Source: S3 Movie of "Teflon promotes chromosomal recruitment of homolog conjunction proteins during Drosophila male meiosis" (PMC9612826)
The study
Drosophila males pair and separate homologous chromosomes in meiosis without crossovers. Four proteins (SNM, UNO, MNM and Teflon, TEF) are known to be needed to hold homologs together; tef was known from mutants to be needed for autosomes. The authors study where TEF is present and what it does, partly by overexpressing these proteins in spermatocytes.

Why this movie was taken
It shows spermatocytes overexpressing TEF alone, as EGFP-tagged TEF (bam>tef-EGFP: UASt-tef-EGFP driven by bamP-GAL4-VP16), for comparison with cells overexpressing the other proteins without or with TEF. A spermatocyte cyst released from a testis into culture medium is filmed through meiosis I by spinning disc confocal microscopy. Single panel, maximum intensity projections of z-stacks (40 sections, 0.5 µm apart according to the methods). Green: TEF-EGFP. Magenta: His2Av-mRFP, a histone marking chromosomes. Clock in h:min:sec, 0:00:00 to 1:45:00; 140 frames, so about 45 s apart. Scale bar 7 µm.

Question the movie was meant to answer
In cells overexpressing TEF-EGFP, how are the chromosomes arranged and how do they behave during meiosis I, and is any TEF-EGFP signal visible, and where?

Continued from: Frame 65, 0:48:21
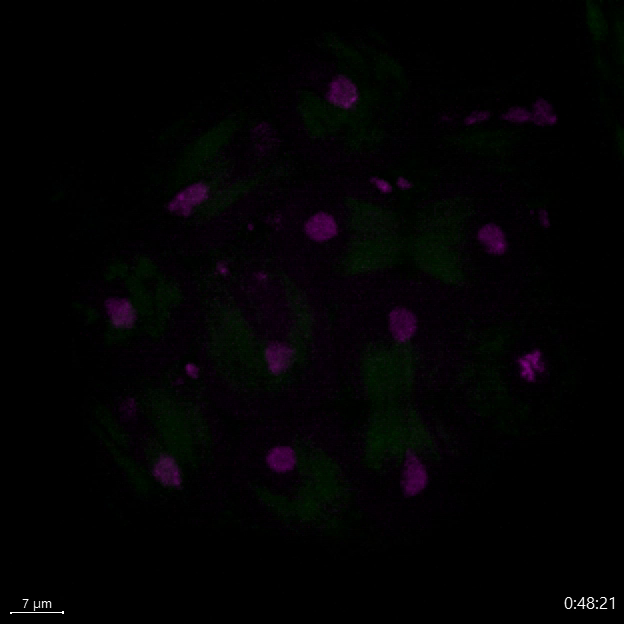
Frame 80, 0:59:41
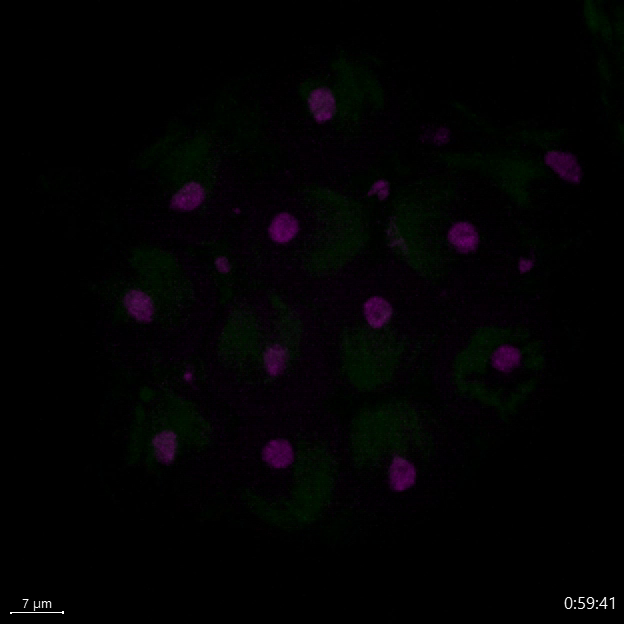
The two lead spermatocytes are completing the furrowing phase of cytokinesis. Within about four minutes the organelle-associated haze in each parts at its waist, then its halves round up, leaving a dark gap of up to about 3 µm, as expected when mitochondria and membranes are divided between daughters. Membranes are unlabelled, and germline sisters normally stay joined by ring canals. The polar sets are now round and separate only another 1–2 µm, to 21–23 µm, so spindle elongation is nearly finished and nuclei are probably re-forming.

The upper-right cell's string draws into a large polar set and a faint partner about 17 µm away, so its laggards were delayed rather than permanently trapped. The newly entered, spiky set at the right edge becomes smooth and round inside a ring of haze, probably telophase seen along the spindle axis.

A faint histone streak appears near one daughter's cleavage face only after both its sets have rounded, with no trail leading from either. Small histone-positive bodies have lain between the cells since prophase, so an overlying somatic nucleus or debris is likelier than lagging chromatin. TEF-EGFP still forms no lasting chromosomal signal; the sole speck, on the right-edge set, is probably a detector hit.

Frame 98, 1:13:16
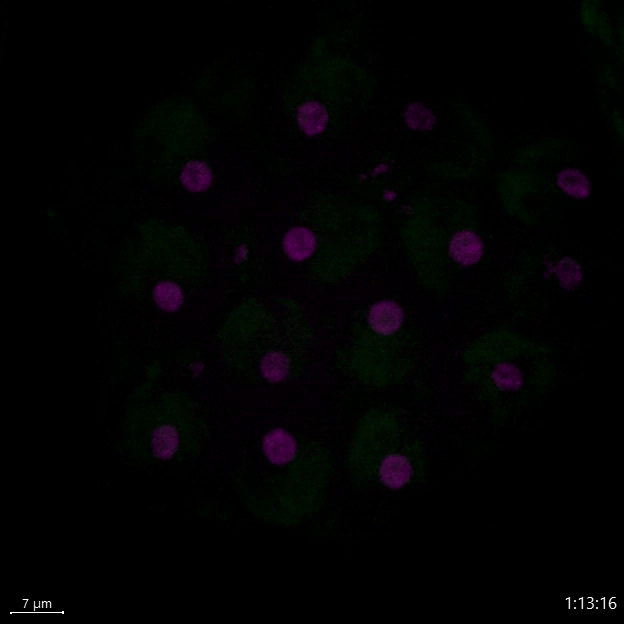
The spermatocyte daughters are finishing meiosis I by rebuilding nuclei, entering the short interphase before meiosis II. The oval or pointed polar sets in the upper-left, left and topmost cells round up gradually over about ten minutes. Most sets become smooth, finely speckled spheres, and the lead cells' nuclei swell by about 0.5 µm to just over 4 µm, fitting re-formed envelopes and modest chromatin decondensation. The nuclei of each lead pair also move 1–2 µm closer, so spindle elongation has ended, probably with spindle disassembly.

The organelle-associated haze spreads from dense crescents into broader, smoother patches, as expected when spindle-bound mitochondria and membranes redistribute. The faint partner of the upper-right pair nearly fades, then rounds into a nucleus like its sister's, so both poles of that stretched division rebuild. A faint nucleus at the right edge probably moved into the imaged volume.

Several small, irregular bodies between the upper daughters shift and change shape without forming a round nucleus. Such bodies lay between the cells before division, so somatic nuclei or debris are likelier than lagging chromatin, though equal segregation remains unproven. TEF-EGFP still forms no spots, including in the rebuilt nuclei.

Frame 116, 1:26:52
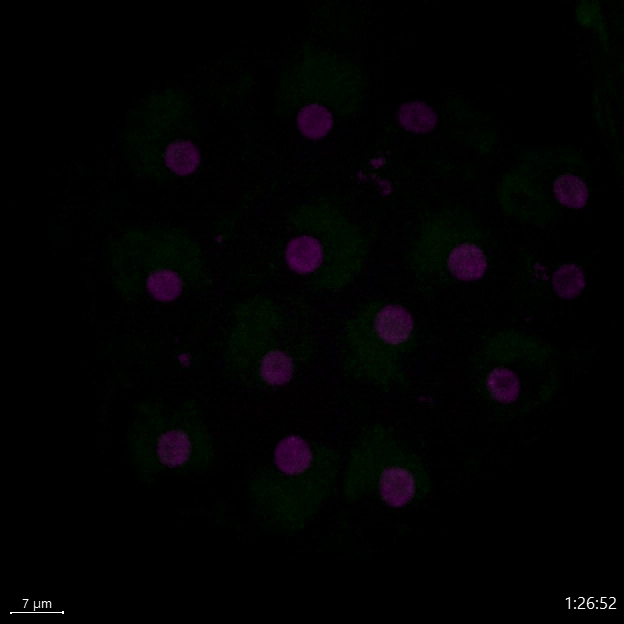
The daughter cells are in the short interphase between the two meiotic divisions, and their nuclei keep growing. The lead daughters' nuclei widen gradually by about 0.5–0.6 µm, and the topmost one by about 0.4 µm. The right-hand oval nuclei round up, so slower sisters are catching up. His2Av-mRFP becomes more even within them, as expected when an envelope imports protein and chromatin partly decondenses. Neither lead pair's separation changes overall by more than about 1 µm, fitting spindles that are no longer pushing, and no nucleus recondenses for meiosis II.

The irregular bodies between the upper daughters keep changing shape without swelling, and others near the left daughters shrink or drift. One fragment beside a right-edge nucleus separates from it. Chromatin left in these cells would often round into micronuclei, and comparable bodies lay between the cells before any chromosomes separated, so somatic nuclei or debris are the likelier source.

The organelle-associated haze stays beside the nuclei, and TEF-EGFP still forms no spots in the nuclei or on the small bodies.

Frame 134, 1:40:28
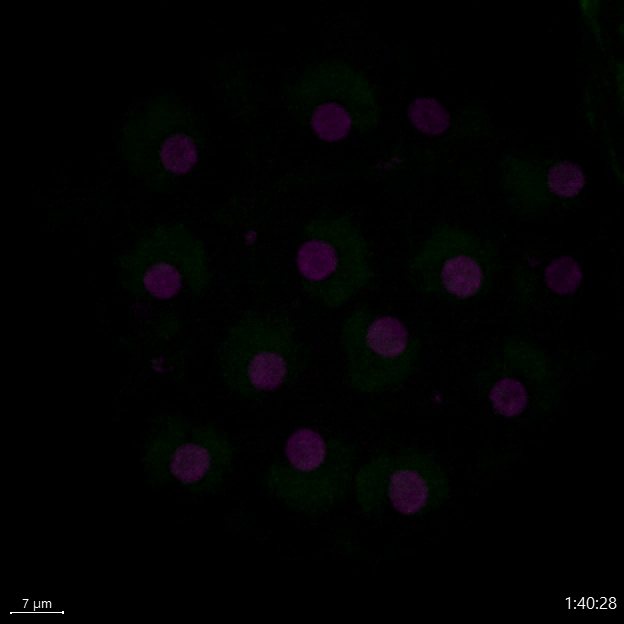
The daughter cells remain in the short interphase between divisions, with nuclei still growing slowly as expected of continued protein import and chromatin decondensation. The topmost nucleus widens by about 0.5 µm and the lead daughters' by 0.3–0.5 µm, to about 5 µm, while the right-hand ones become rounder. The upper lead pair's nuclei also drift about 2 µm closer, to 19 µm, while the lower pair's spacing changes by less than 1 µm. Daughters joined by a ring canal could settle together like this, although movement of the cells could do the same. His2Av-mRFP stays finely even but dims slightly, from spreading through a larger volume or bleaching. No nucleus recondenses, about 70 minutes after the first anaphase I.

The irregular bodies between the upper daughters fade to faint traces over roughly seven minutes, and the other small bodies drift, dim or reappear without rounding up. This again favours material moving through the imaged volume, perhaps somatic nuclei or debris.

The organelle-associated haze becomes rounder and, in some cells, wraps further around the nucleus, probably as mitochondria redistribute. TEF-EGFP still forms no nuclear spots. TEF could be scarce, diffuse or unstable without its partners; this movie alone cannot distinguish these.

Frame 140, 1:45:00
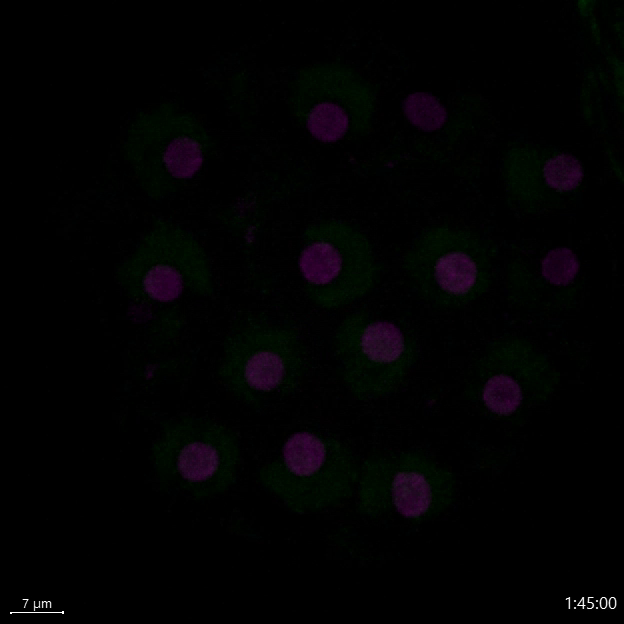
The daughter cells stay in the short interphase between divisions. Their nuclei remain smooth, round and evenly filled with His2Av-mRFP and grow by another 0.1–0.2 µm, about the same slow rate as before, so re-expansion after meiosis I continues. The upper lead pair's nuclei come a further 1–2 µm closer, while the lower pair stays put. None recondenses, so meiosis II has not begun. This interphase normally lasts about 54 minutes (PMC5957430), and the lead daughters are probably 45–50 minutes into it, so they are not visibly delayed.

Small irregular histone-positive bodies appear within 45 seconds in the space between the lower daughters, change shape and almost vanish about two minutes later. Chromatin stranded by anaphase would not come and go so fast, which further favours somatic nuclei or debris moving through the imaged volume.

TEF-EGFP still forms no nuclear spots, and the cytoplasmic haze is unchanged. Across the movie, cells with the TEF transgene gathered their chromosomes, separated them and rebuilt nuclei without visible TEF on chromatin. Some chromatin lagged briefly and equal segregation could not be checked. TEF may need its partners to accumulate or remain stable, but that requires the comparison movies.

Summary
*Drosophila* spermatocytes link homologs without crossovers, so each bivalent can be pulled from both poles until anaphase I releases it. Nine spermatocytes of one cyst are visible at the start, and a probably somatic nucleus soon joins them. All nine begin in late prophase with separate chromatin territories. Between about 0:03 and 0:15 their nuclei lose free His2Av-mRFP, and the territories condense into compact bodies, about three where all are in view. These shuttle, gather and scatter during prometaphase; most are clustered by about 0:30. The two lead cells separate their homologs at 0:30–0:31, and the others follow by about 0:43, with some chromatin trailing. Spindle elongation carries the lead cells' sets 15–17 µm apart by 0:39 and 21–23 µm by 1:00. Their organelles are pinched at 0:48 and parted by about 0:52. Daughter nuclei then round up and swell to about 5 µm, remaining in interphase until 1:45. From opening to round, parted daughters takes the lead cells about 50–57 minutes, close to the 58 minutes reported for meiosis I elsewhere (PMC5957430).

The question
The movie answers this largely, but not fully. The chromosomes look as expected for normal meiosis I: separate territories (0:00:00), compact bodies (0:10:35), clusters (0:30:13), opposing sets (0:33:14–0:48:21) and round daughter nuclei (1:45:00). Excess TEF-EGFP therefore causes no obvious failure of pairing, gathering or separation. No reproducible TEF-EGFP spots appear on chromosomes at any stage. The only persistent signal is a faint, fibrous cytoplasmic haze around the nucleus and spindle, which behaves like mitochondria and may be autofluorescence (PMC5957430). The companion movies of SUM overexpression, without and with TEF, look very different: a bright UNO-mCherry mass sits on chromatin until about anaphase, and many cells then stretch chromatin into lasting bridges. TEF alone produces neither. Those movies show UNO, not TEF, so they do not reveal where TEF goes when its partners are abundant. This movie cannot show whether TEF-EGFP is scarce, diffuse or below detection, whether individual homologs are correctly paired, or whether segregation is equal. There is no untagged control here, and expression is not measured.

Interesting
1. Sisters open their nuclei over more than ten minutes, yet all nine begin anaphase 27–30 minutes after their own opening. Entry may be set cell by cell, while a timer or spindle checkpoint governs release; loss of the checkpoint protein Mad2 shortens this interval by about 10 minutes (PMC5957430). I am fairly sure of the timing, to within a minute or two, but not of its cause. Test with a Cyclin B reporter and checkpoint mutants under TEF overexpression.

2. Bivalents gather, scatter and regroup before anaphase (about 0:12–0:22). In the lead and bottom cells this falls mostly within the roughly 15 minutes that normal cells take to bi-orient (PMC5957430), so it is probably ordinary attachment and correction. The movement is clear, although projection exaggerates some gathering. Test by imaging labelled centromeres and microtubules in three dimensions, with and without Aurora B inhibition.

3. Some chromatin trails in anaphase and later joins the polar sets (0:33–0:59). In one lead cell a lagging two-lobed body splits, and its halves go to opposite poles, which looks like late release of a single bivalent. X–Y lags normally (PMC5957430), so excess TEF may have no part in it. I am confident of the split, but not of which bivalent it is. Test by comparing lag frequency with driver-only siblings, and by following chromosome-specific labels through both divisions.

